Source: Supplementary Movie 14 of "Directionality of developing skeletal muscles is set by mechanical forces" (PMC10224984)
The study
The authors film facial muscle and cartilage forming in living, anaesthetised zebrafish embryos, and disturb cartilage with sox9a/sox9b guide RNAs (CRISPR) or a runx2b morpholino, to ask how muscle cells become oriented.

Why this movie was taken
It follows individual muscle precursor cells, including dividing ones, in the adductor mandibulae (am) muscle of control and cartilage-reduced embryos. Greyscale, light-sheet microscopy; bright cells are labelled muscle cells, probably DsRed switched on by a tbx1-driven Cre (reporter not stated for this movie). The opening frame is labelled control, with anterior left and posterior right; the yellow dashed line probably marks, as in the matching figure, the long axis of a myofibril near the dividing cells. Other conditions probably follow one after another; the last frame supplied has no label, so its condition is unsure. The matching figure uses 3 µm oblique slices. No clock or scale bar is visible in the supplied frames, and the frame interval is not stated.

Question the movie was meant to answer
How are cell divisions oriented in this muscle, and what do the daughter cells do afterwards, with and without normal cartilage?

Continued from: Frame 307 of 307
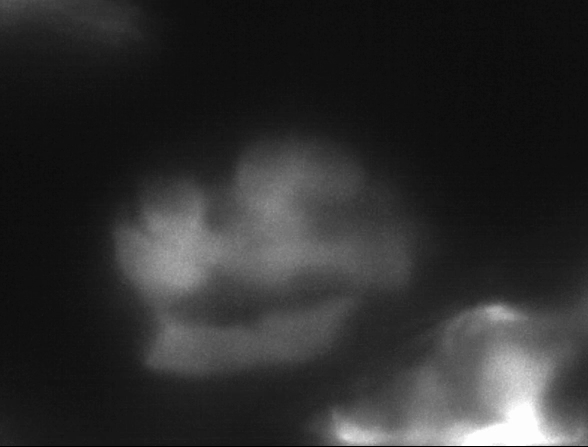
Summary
Jaw-closing muscle precursors must divide, respread, elongate and, from other work, fuse along one axis to pull effectively between cartilages. With no clock, times are frame numbers, and several pauses are held images. In the control (1–121), posterior cells kept a shared direction. The marked precursor probed with processes, withdrew them, was a sphere by 44 and cleaved at 57, within about 20–25 degrees of the muscle's axis. Its daughters tapered end to end along the fibres by 74, then narrowed into a continuous profile by 90, within a bundle that was compact by 105.

In the sox9a/b-guide embryo (122–248), labelled cells were scattered. The marked precursor was a sphere by 181 and two round daughters at 194, within about 10 degrees of the marked axis. The daughters slid past each other and back into line (200–222), then gave one smooth spindle close to the axis by 248. In the runx2b-morpholino embryo (249–307), the marked cell rounded by 276, but its products could not be followed. Another cell probably divided roughly lengthwise at 305. Protrusion and elongation continued in both treated embryos, but neither slice showed a control-like bundle.

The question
Partly. Where cleavage can be seen, it was roughly along the muscle in the control (57) and in the sox9a/b-guide embryo (194), so these two cells show no loss of division orientation when cartilage is targeted. The runx2b-morpholino embryo gives one probable, roughly lengthwise division (305) and one marked cell whose axis cannot be assigned (276–292). The clearer difference comes afterwards. Control daughters spread beside existing fibres and stayed in line with little reorientation (57–90), whereas sox9a/b-guide daughters shuffled before elongating, with no bundle to join (194–248). This fits reduced cartilage weakening shared packing more than the division axis, but each condition is one embryo, cells moved through thin slices, angles are in the image plane only, and stages may differ. Cartilage is unlabelled, so its causal role is not shown.

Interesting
First, precursors tested and withdrew protrusions before rounding in the control (27–44) and sox9a/b-guide (161–181) embryos, and both then divided roughly along the axis. They may read direction before setting the spindle; fairly sure of the behaviour, unsure of its purpose. Imaging membrane, spindle and chromosomes in 3D, then disturbing protrusions locally, would test whether the last process predicts the division axis.

Second, a control cell on the muscle's inner edge condensed into an intensely bright, knobbly mass and broke up (78–87), while its smooth neighbour lengthened in its place and later seemed to move posteriorly along the fibres (88–121). Cell death with a neighbour filling the space is the best reading; moderate confidence, since cells also left the slice. Single-cell photoconversion with a caspase reporter would test it.

Third, neighbouring cells in the runx2b-morpholino embryo packed into a lengthwise band (304–307) without a compact bundle. Cell–cell adhesion may align cells locally while cartilage, or tension from it, coordinates the whole group; low to moderate confidence. Mosaic cadherin disruption and laser cuts at cartilage attachments, with alignment measured over distance, would test this.

